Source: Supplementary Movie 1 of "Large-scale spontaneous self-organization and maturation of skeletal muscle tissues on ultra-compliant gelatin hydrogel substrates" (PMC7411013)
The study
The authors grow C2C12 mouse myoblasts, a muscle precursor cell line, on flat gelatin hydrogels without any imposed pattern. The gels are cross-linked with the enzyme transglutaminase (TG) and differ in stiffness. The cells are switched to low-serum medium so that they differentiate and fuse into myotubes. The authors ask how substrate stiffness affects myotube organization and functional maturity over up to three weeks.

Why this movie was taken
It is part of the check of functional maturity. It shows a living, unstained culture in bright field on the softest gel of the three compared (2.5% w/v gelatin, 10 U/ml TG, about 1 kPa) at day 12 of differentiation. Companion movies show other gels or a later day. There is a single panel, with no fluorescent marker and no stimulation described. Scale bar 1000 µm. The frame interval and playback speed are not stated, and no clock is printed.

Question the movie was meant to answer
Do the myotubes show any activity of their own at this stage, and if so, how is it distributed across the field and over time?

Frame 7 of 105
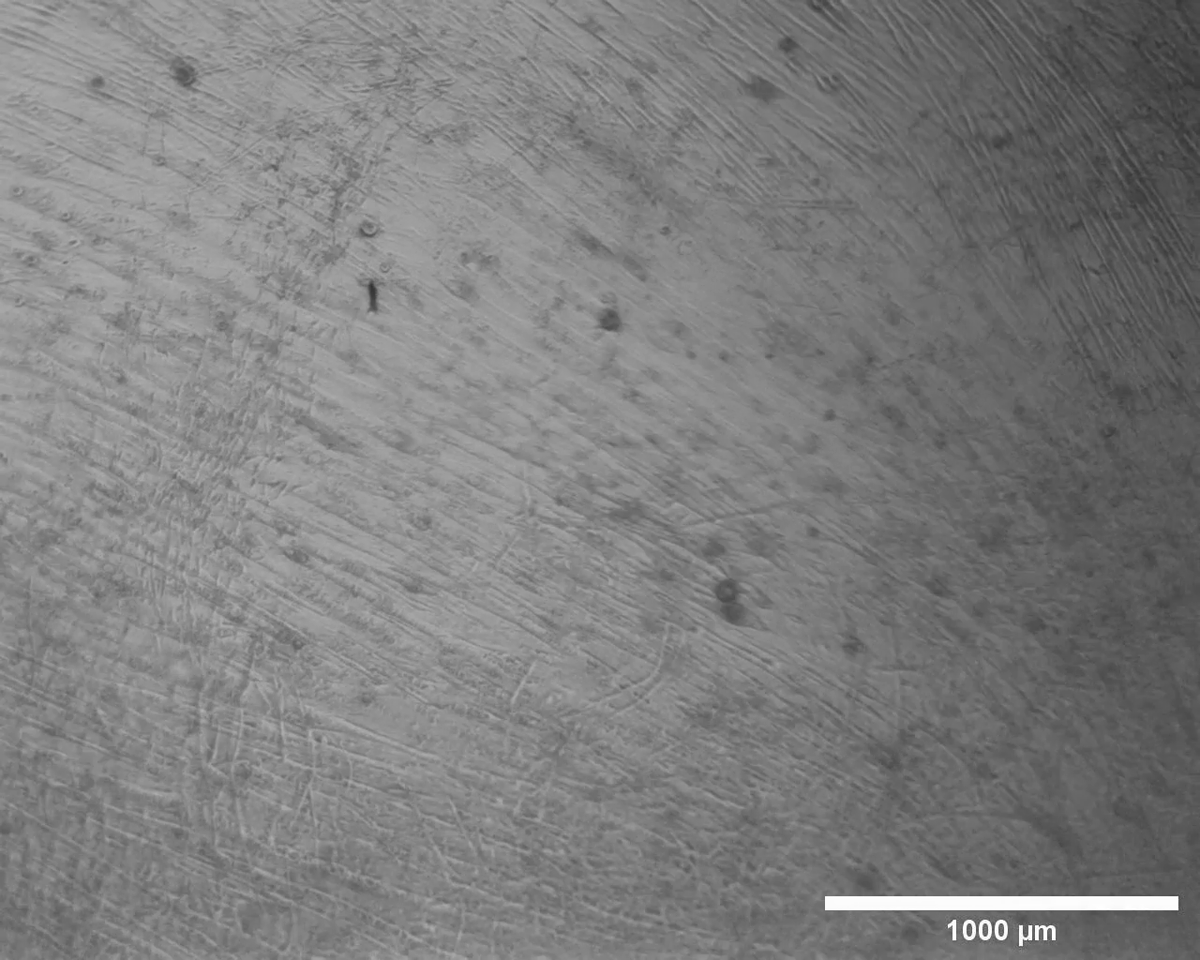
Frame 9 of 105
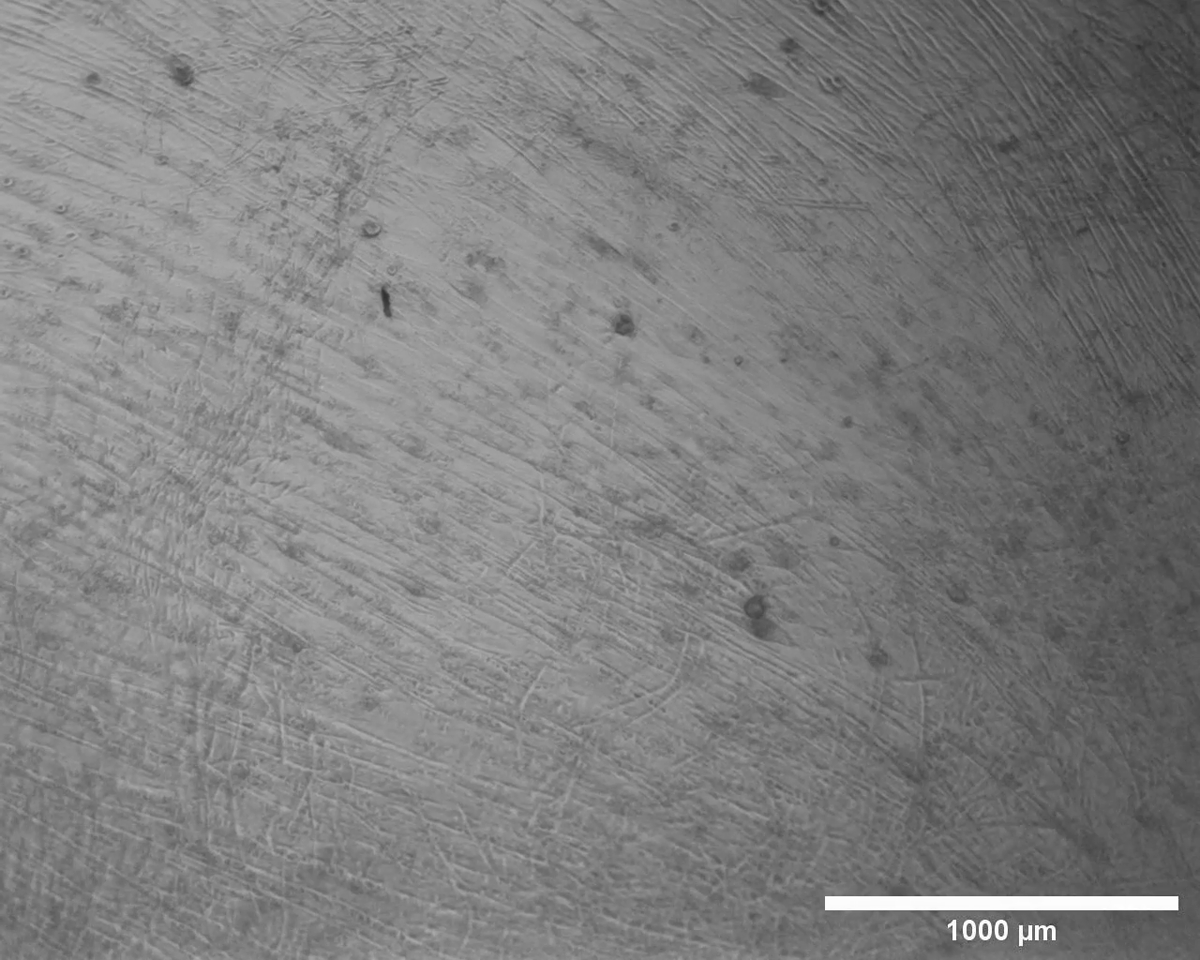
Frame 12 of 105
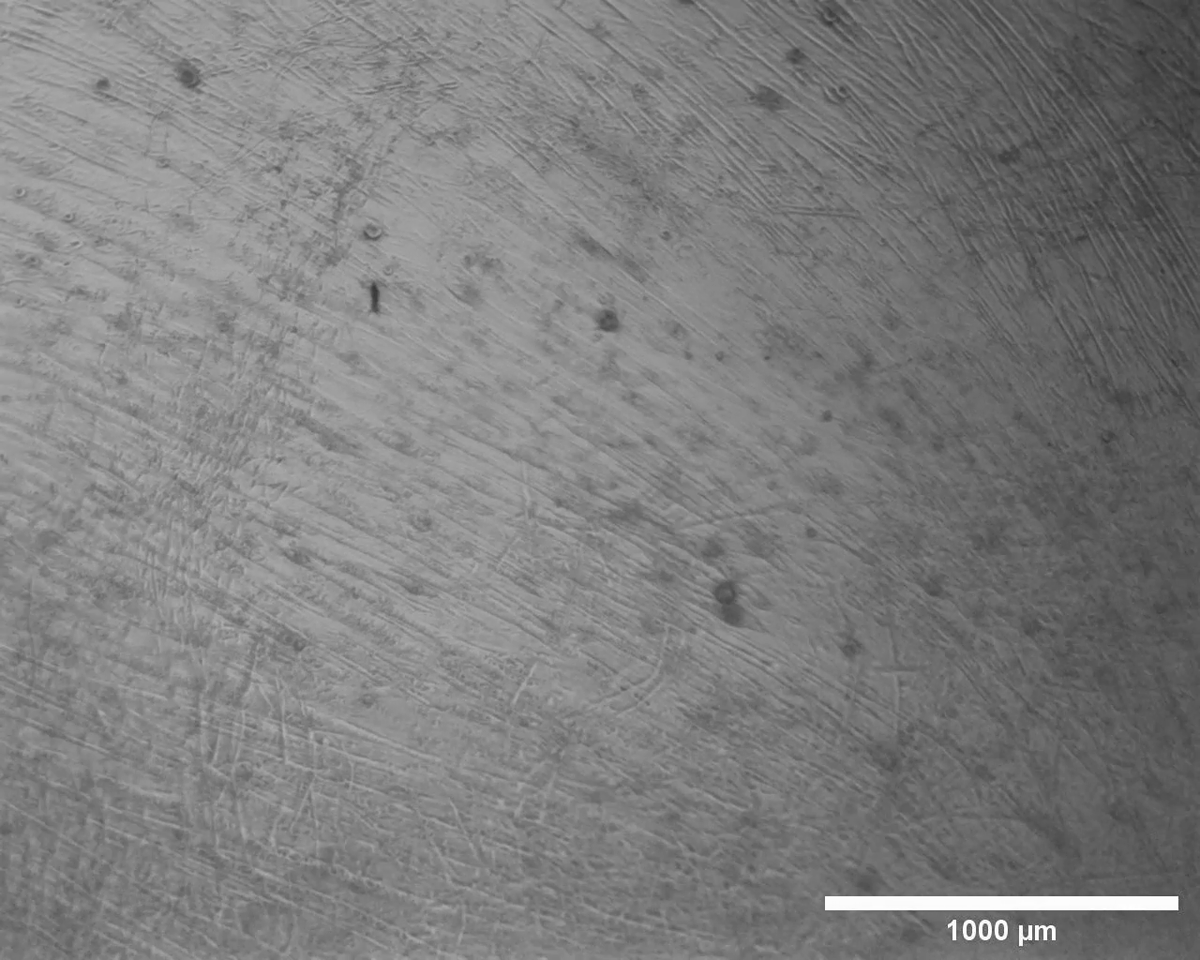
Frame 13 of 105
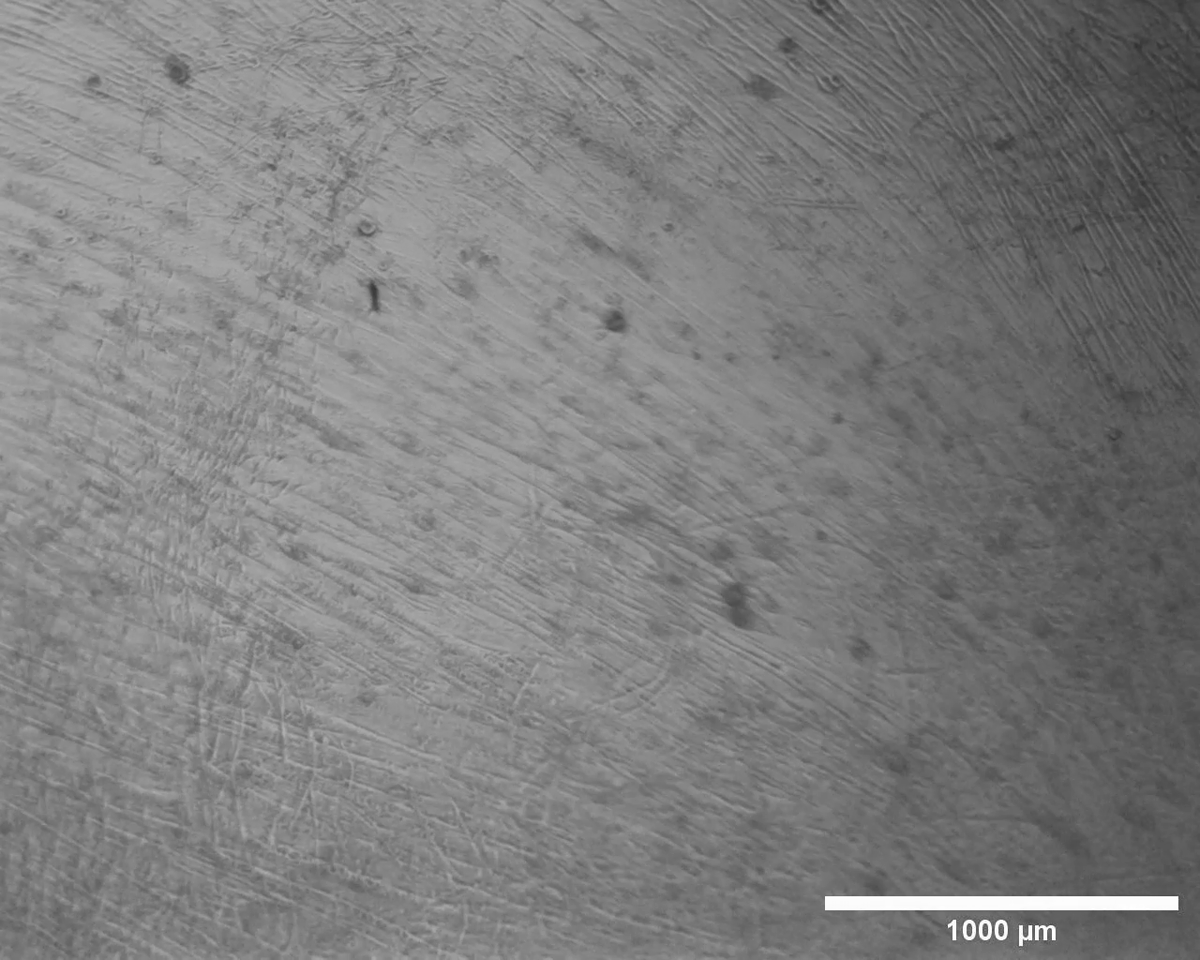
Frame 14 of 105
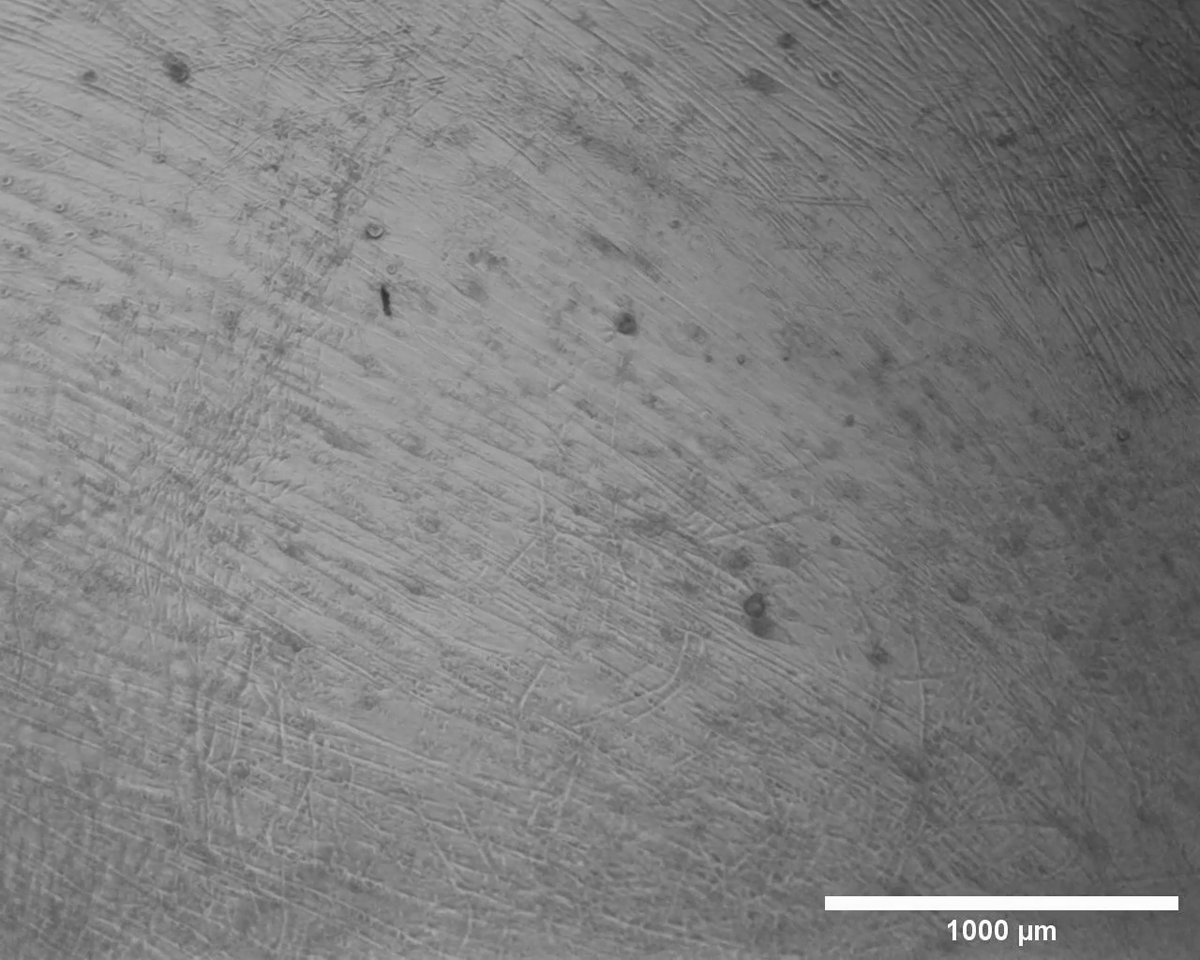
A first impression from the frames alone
Distant regions of the sheet twitch nearly together, in a preferred order that can reverse. In the second to seventh twitches the upper regions lead the lower centre. They are either pulled first (frames 11–12) or already letting go while the lower centre is still drawn in (19–20, 24–25, 30–31, 32–33, 37–38). In the first twitch (frames 7–8) the lower centre moves first and the upper right is still being pulled as the lower centre begins to recoil. My whole-movie summary counts one more reversal, in the thirteenth beat. Skeletal myotubes are normally thought of as electrically separate units, so field-wide recruitment without nerves needs an explanation. A reversible order argues against a fixed delay from slow mechanics alone. I infer more than one initiation site with weak or slow coupling between regions, which could be residual gap junctions, cytoplasmic bridges from incomplete fusion, or stretch-triggered firing.

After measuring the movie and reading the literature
Nerve-free muscle sheet: one twitch reverses order
In a nerve-free sheet of lab-grown mouse muscle, patches up to about 1.5 mm apart shorten within about a frame of each other in all 18 twitches counted, with the upper-right edge ahead of the lower centre in 16, clearly behind it in one, and undecided in one.

The tests this claim most needs cannot be run here: there is no clock, no calcium or voltage signal, and no coupling blocker. What carries recruitment across the sheet is therefore untested. What follows is motion and strain only.

These mouse myotubes have no nerves, yet all 18 twitches I counted shorten every region tracked. The first reader said that distant regions move nearly together in a preferred order that can reverse. The preferred order is real. In displacement the upper right moves first and lets go while the lower field is still drawn in. Because a contracting patch drags its neighbours, I mapped strain, the local shortening. The right edge leads the lower centre in 16 of 18 twitches, by 0.21 ± 0.07 frame in ten single twitches; the upper left does not lead.

One twitch of 18 is clearly reversed. In the first, the lower centre is near its peak at frame 7 with the right edge half contracted; at frame 8 the lower centre relaxes as the right edge peaks. The lag is +0.31 to +0.35 frame across five tracking settings. A fixed sequence, even with different twitch shapes in the two regions, reaches only +0.18 in simulation. The same ceiling means that the upper middle's lag in this twitch proves nothing, and that the thirteenth twitch, the reader's second reversal, is undecided at the right edge. There the upper middle still leads.

The best explanation is several contractile territories that recruit one another, more than one of which can lead. The evidence is thin. None of the three other movies shows a reversal (order not measured in Movie 3). In Movie 2 regions do fire alone, but its three large beats keep the same order, correlation 0.86 to 0.88, whatever local twitch came before. Two near-coincident activations, or a pacemaker outside the frame, also remain possible. Movie 3, on the stiffest gel, is small in amplitude but also nearly synchronous.

The source paper says only that contractions look more concerted on softer gels, without stringent analysis. Of its four figures only Fig. 4b shows contraction, as one rest and one contracted frame. The phenomenon is known: array recordings from primary skeletal muscle cultures show culture-wide spikes that start at different sites and run in opposite directions, and electrical coupling through incomplete fusion has been proposed. What is left is one strain-level example in C2C12 on soft gelatin.

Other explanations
1. One fixed sequence sampled at different phases. For: twitches last 2-4 frames; with unequal twitch shapes a usual lead can yield +0.18, which covers beat 13's right edge and beat 1's upper middle. Against: beat 1's right edge is +0.31 to +0.35. About 10% for beat 1; not excluded for beat 13.
2. Passive pulling. For: explains most of the early upper-left motion and the lower-versus-upper reversal in frame 79, which vanishes in strain. Against: beat 1 survives in strain. About 10% for beat 1.
3. Frames 7-8 are two nearly coincident activations, not one spreading beat. For: the two peak one frame apart. Against: all 18 twitches recruit both regions. About 25%, not excluded; it still needs a separate lower initiator.
4. A pacemaker outside the field with variable paths. For: the sheet continues beyond the frame and the usual leading strip touches the right edge. About 25%, not excluded.
5. Camera artefact. Against: row scanning gives a constant order, no repeated frames, blur in frames 7 and 79 acts on all regions of one exposure. About 3%.
6. Stretch-triggered rather than electrical recruitment. Very compliant gel, about 90 µm displacements; not separable without a frame rate.

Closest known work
Nearest: PMC6190753 (opened, passages read; primary skeletal muscle cultures on a 3.85 × 2.10 mm electrode array). Spikes become synchronised across the chip, start at different places and travel in different directions; two spikes in one culture ran in opposite directions at about 0.2 m/s. Same: field-wide recruitment without nerves, several initiation sites, reversible order. Left as new: a single strain-level example in C2C12 on soft gelatin.
PMC5095645 (opened, passages read; cultured rat myotubes on electrodes): concomitant bursts, propagation at 150-200 cm/s, subthreshold potentials without neurons, attributed to electrical coupling by incomplete fusion or to myotube branching. Same: proposed mechanism. Differs: 0.8 mm field, no reversal in the passages read.
PMC7411013 (source, opened): 'more concerted' contractions only.
PMC5457768 (C2C12 gap-junction communication; opening only, a check, not opened).

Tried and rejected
Joint template fit returned no output and was not used; replaced by time centroids and simulation. The equal-shape simulation was too lenient; unequal shapes reach +0.18, so the claims for beat 13 and for the upper middle were dropped. Movie 2 precursors as evidence for several initiators: withdrawn. Movie 3 as an uncoordinated control: withdrawn. SVD gives 95% + 4% in two modes: an out-of-phase component exists, without direction. Beats 30, 32, 57, 60, 83 and 86 left out of centroid statistics because windows overlap, but counted in the 16 of 18. Propagation speed: no frame interval found. Regions were chosen after seeing the strain maps; shifting them by 40 px did not change beat 1.

